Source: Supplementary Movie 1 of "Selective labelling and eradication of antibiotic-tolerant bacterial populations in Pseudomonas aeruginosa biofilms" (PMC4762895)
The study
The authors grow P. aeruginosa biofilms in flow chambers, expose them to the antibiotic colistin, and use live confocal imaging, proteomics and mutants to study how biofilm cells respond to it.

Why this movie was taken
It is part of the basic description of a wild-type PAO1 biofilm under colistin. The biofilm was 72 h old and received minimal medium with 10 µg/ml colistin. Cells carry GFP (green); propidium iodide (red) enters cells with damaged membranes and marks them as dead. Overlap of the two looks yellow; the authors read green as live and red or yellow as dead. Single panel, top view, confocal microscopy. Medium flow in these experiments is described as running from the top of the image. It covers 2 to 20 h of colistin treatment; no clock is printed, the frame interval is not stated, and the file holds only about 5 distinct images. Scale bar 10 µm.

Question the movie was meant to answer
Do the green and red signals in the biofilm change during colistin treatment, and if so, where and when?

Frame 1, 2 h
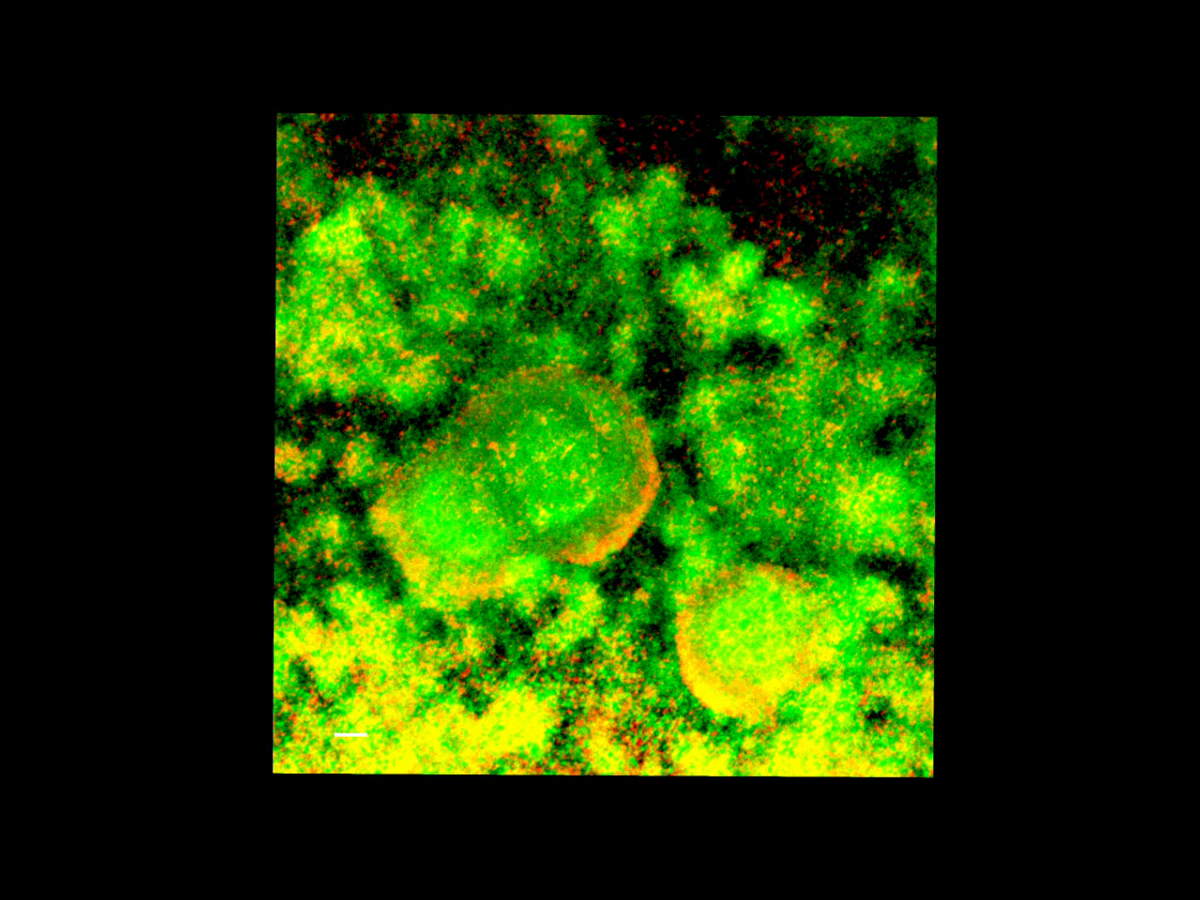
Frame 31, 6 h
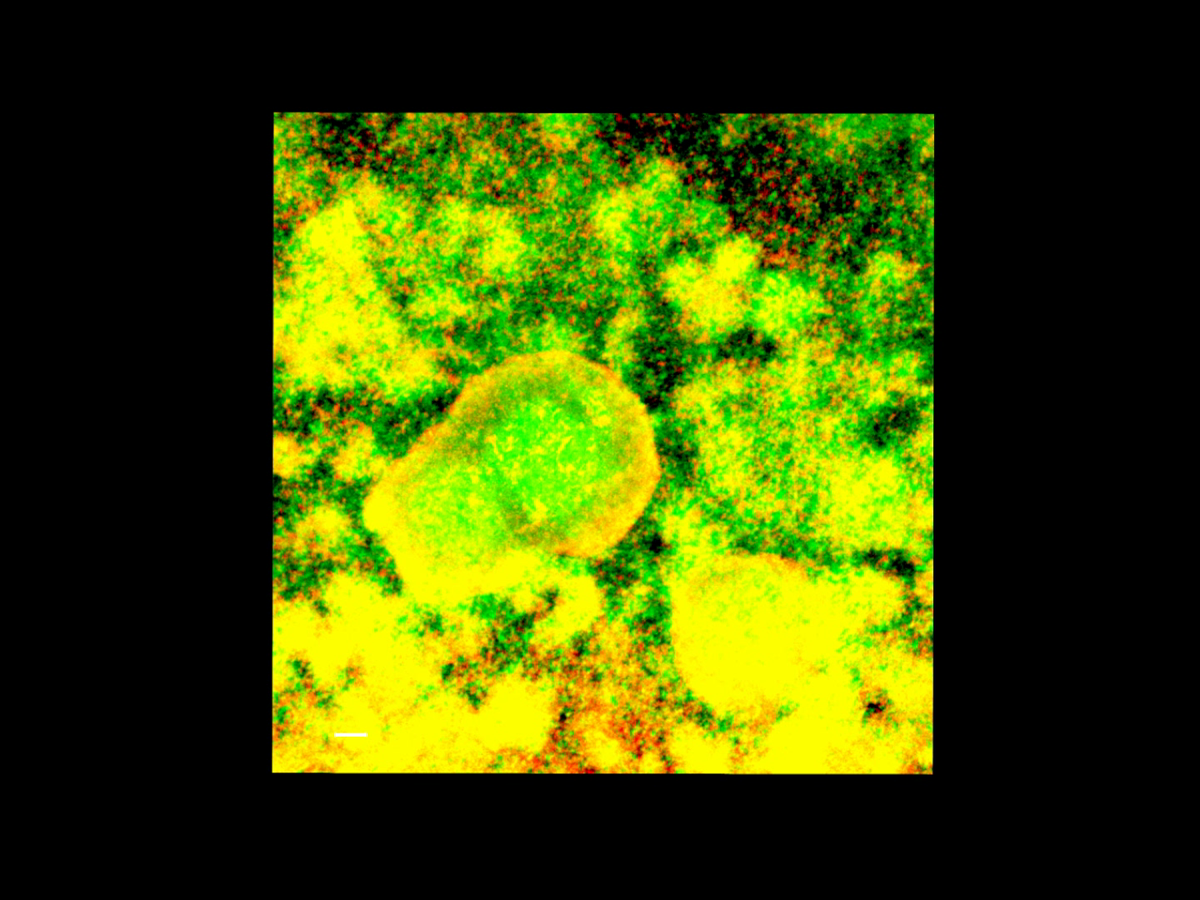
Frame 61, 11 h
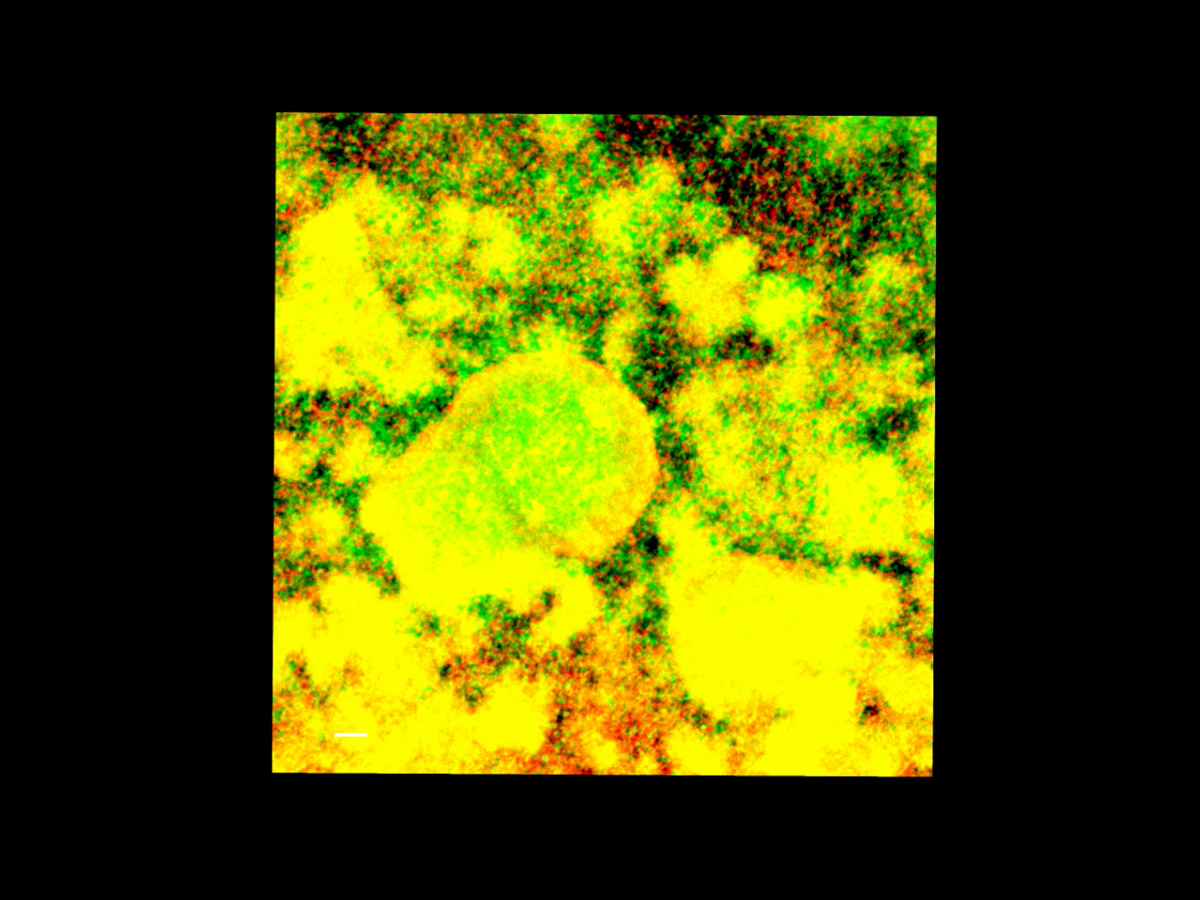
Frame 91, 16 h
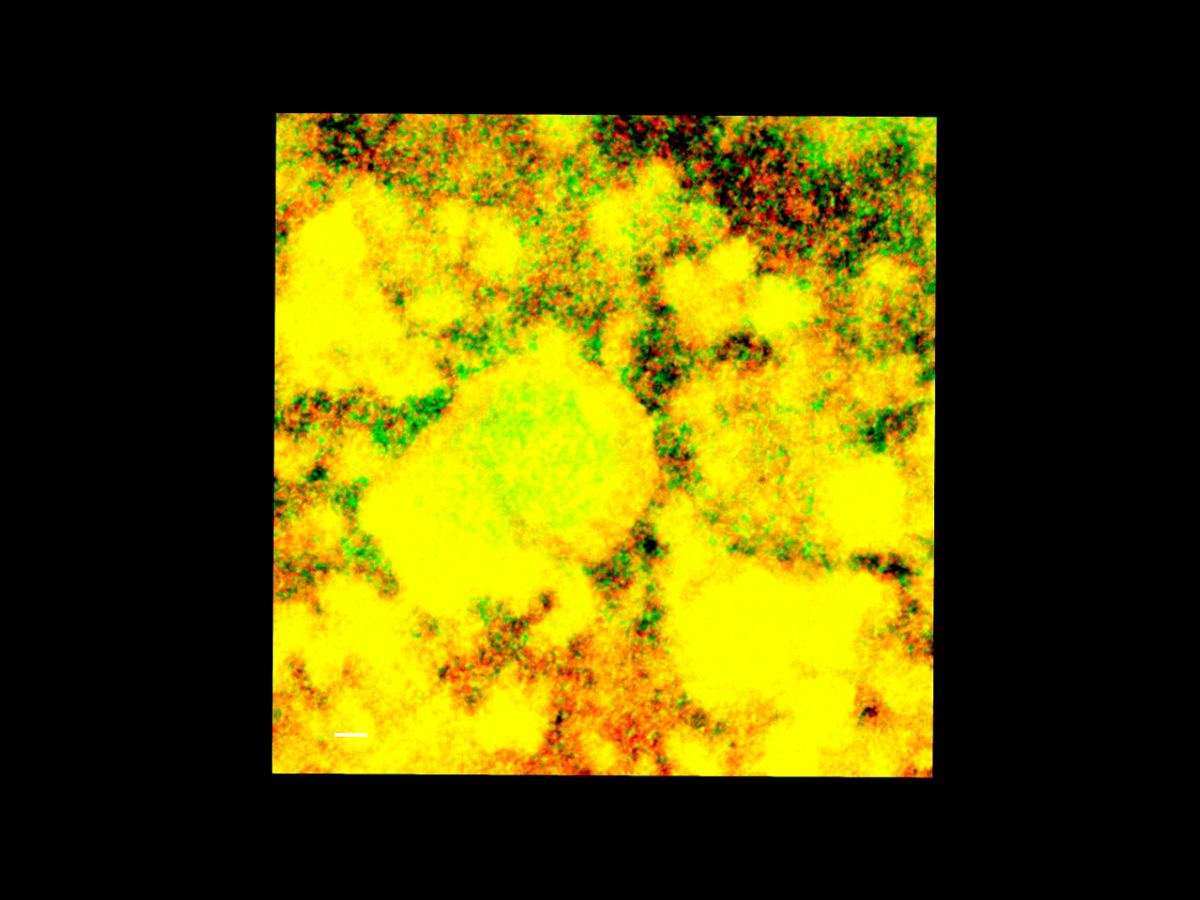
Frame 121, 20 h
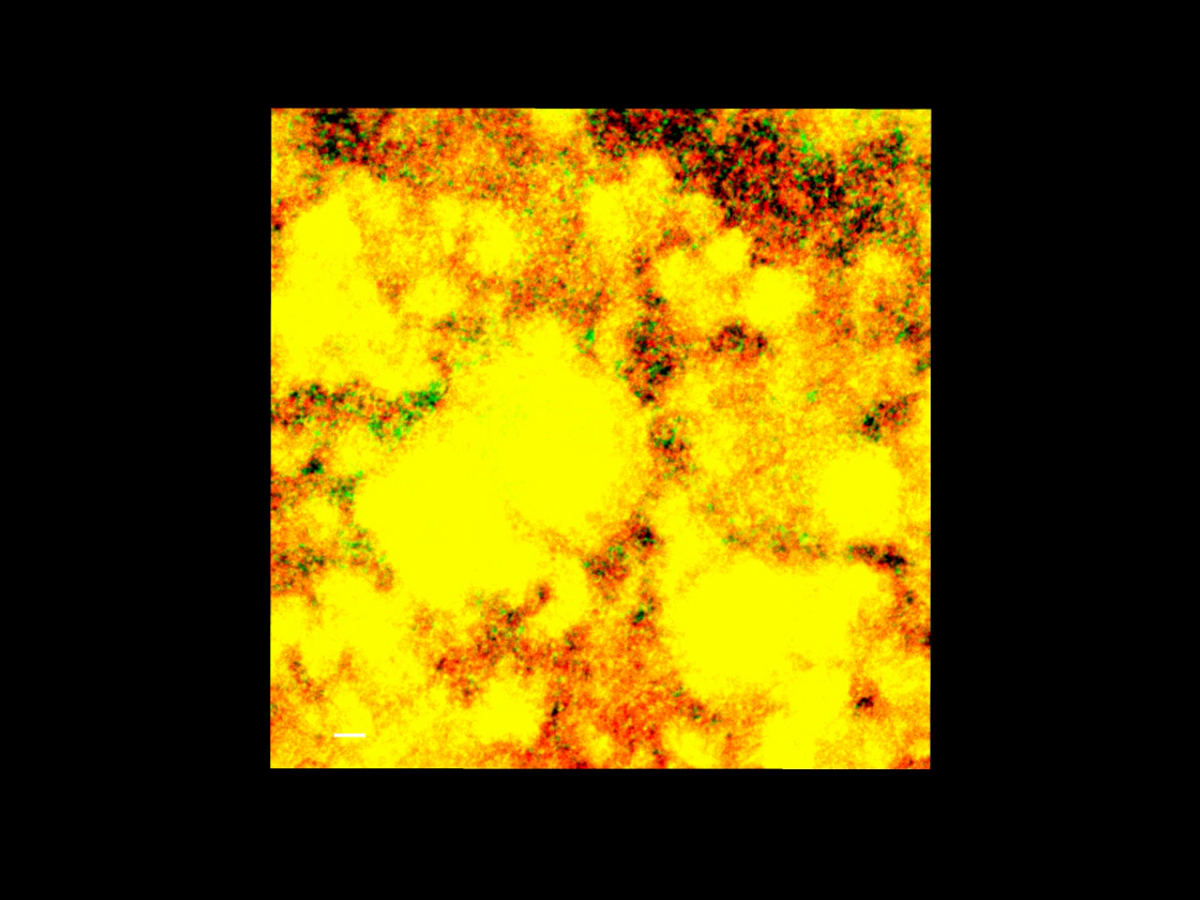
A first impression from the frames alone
Signals are largely separate in sparse gaps but overlap almost everywhere in dense biofilm. Seen: in gaps, where specks are small and little stacked, many signals are either propidium-iodide-only or GFP-only and stay side by side from 6 to 16 h; overlap dominates only where biofilm is thick. Inference: if a single cell usually loses GFP around the time it admits dye, much of the overlap in thick regions could be live and dead cells superimposed in depth, and reading all overlap as dead would undercount survivors. The alternative is that packed cells or matrix hold GFP inside leaky cells while exposed cells lose it. Either explanation would mean that overlap has a different meaning in dense and sparse biofilm.

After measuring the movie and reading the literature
Red-green overlap mostly tracks biofilm thickness
In one colistin-treated biofilm the live and dead colours look separate in thin gaps and merged in thick areas, but the merging is about what coverage alone predicts, and the movie cannot show whether any living cells are hidden in the yellow areas.

The tests that would settle this, single cells in depth and regrowth of yellow cells, cannot be made from these saturated projections of one biofilm field at five times.

The first reader saw propidium iodide (PI) and GFP lying apart in sparse gaps but merged in dense biofilm, and suggested that merged signal could be live cells over dead ones.

The contrast is real. Pixels with both colours make up 10, 20, 30 and 27% of gap signal at 6, 11, 16 and 20 h, against 81-98% outside. Movie 3 repeats it in what looks like the same biofilm; the side view Movie 2 does not, though its sparse regions are image edges.

Most of it follows from coverage. In the densest areas overlap is 1.00-1.03 times the product of green and red coverage at 5 of 5 times; over all coverage levels 19 of 27 bins lie within 10% of chance and 8 do not. Up to 75% of dense pixels are saturated in red, so dense overlap carries little information either way.

In the gap the colours are not mutually avoiding from 6 to 16 h. Overlap is 1.14-1.35 times chance over 6-20 h, shrinking to 1.05-1.16 after fine density adjustment, whereas simulated exclusion gives 0.08-0.36. Three low bins at 2 and 6 h fall below 0.85, and at 24-34 h the voids of Movie 3 do show avoidance, 0.17-0.26 in 3 of 3 frames. Exclusion can thus occur later, where the paper describes tolerant migrating cells.

The undercounting idea needs GFP to vanish around dye entry. At PI-gaining pixels, matched for green and local density, GFP change was significantly higher than in controls in 6 of 11 comparisons and significantly lower in none; three dense estimates were slightly negative. Halo or thickness could produce the positive sign, so this fails to support the premise rather than disproving it. Culturable counts fall to about 0.3% (by eye) while GFP covers 98% of non-gap pixels at 11 h, which fits retained GFP, though coverage is not cell number.

The paper's sections point both ways: Fig. 4a has an orange-yellow carpet, Supplementary Fig. 5 mostly separate clusters. Whether packed cores keep more GFP than edges is untested; path length gives the same profile.

The paper labels yellow as dead by convention. That PI-positive biofilm cells can be alive is known (PMC6482146). I file the finding as a projection and saturation effect.

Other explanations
A. Live cells lying over dead cells make up most overlap, so survivors are undercounted. Probability about 0.1. Against: its premise, GFP loss around dye entry, found support in 0 of 11 comparisons and c.f.u. collapses. For: the image is a projection so some superposition is certain; Supplementary Fig. 5 (colistin, optical section) shows mostly separate red and green clusters; c.f.u. can miss non-culturable or clumped cells.
B. Packed cells or matrix hold GFP, exposed cells lose it. About 0.25 as an added effect. For: at 24 h green rises from 37 at cluster edges to 240 in cores; gap PI-only share reaches 65% at 20 h. Against: path length gives the same profile, red is saturated, and sparse PI-negative pixels dim too from 16 to 20 h (-30 versus -17), so bleaching or display change would do.
C. PI on extracellular DNA around living cells. About 0.1 as main source; known elsewhere (PMC6482146); c.f.u. loss argues against dominance. For: 99% of gap PI onsets at 2-6 h and 20-40% later had no prior GFP, which would also fit debris or dim cells.
D. Colour crosstalk. About 0.03: pure red specks and pure green areas coexist at 2 h.
E. Video colour subsampling. Independent simulated specks give 1.00-1.04; unlikely.

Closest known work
Nearest: PMC6482146 (opened, passages). Same: double-stained biofilm cells can be alive, so PI overcounts death. Differs: E. coli and S. epidermidis, SYTO 9 not GFP, no antibiotic, cultivability stayed high.
PMC13595966 (opened, passages): some PI-positive A. baumannii regrow after a polymyxin. Same: PI-positive is not always dead. Differs: sorted cells of another species, no GFP overlap or density comparison.
PMC4243816 (opened, passages): eGFP plus PI for E. coli on surfaces; same dye pair, no thick biofilm.
PMC6737244 (opened, passages): GFP relocation in peptide-treated V. cholerae.
PMC8121819: search abstract only, method.
Source: PMC4762895.
Left as new: only the pixel-level remark that GFP does not fall detectably with PI gain in this one field; not a biological finding by itself.

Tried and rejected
- Cross-correlation for exclusion in gaps: none in this movie, small positive peak (+0.17 to +0.24).
- Simulated mixtures: first read as 15-50% double-positive specks; withdrawn, because density adjustment cuts the excess to 1.05-1.16 (12-px blocks; 1.10-1.33 with 20-px blocks) and the model fails at 20 h.
- PI-onset test without density matching: dense differences +5.5, -1.6, -1.1, -16.3; with matching +3.0, -1.8, -2.8, -6.9. Sparse 2-6 h could not be tested (54 pixels).
- Reverse test: PI after GFP loss versus GFP kept, sparse 30/55, 39/74, 71/95%; gap 23/22, 37/57, 61/82%, so 5 of 6 lower and 1 equal. Not matched for local density, so not used as strong evidence.
- Side-view movies: low-coverage bins are edges, not gaps.
- Not possible: depth, single cells, regrowth.

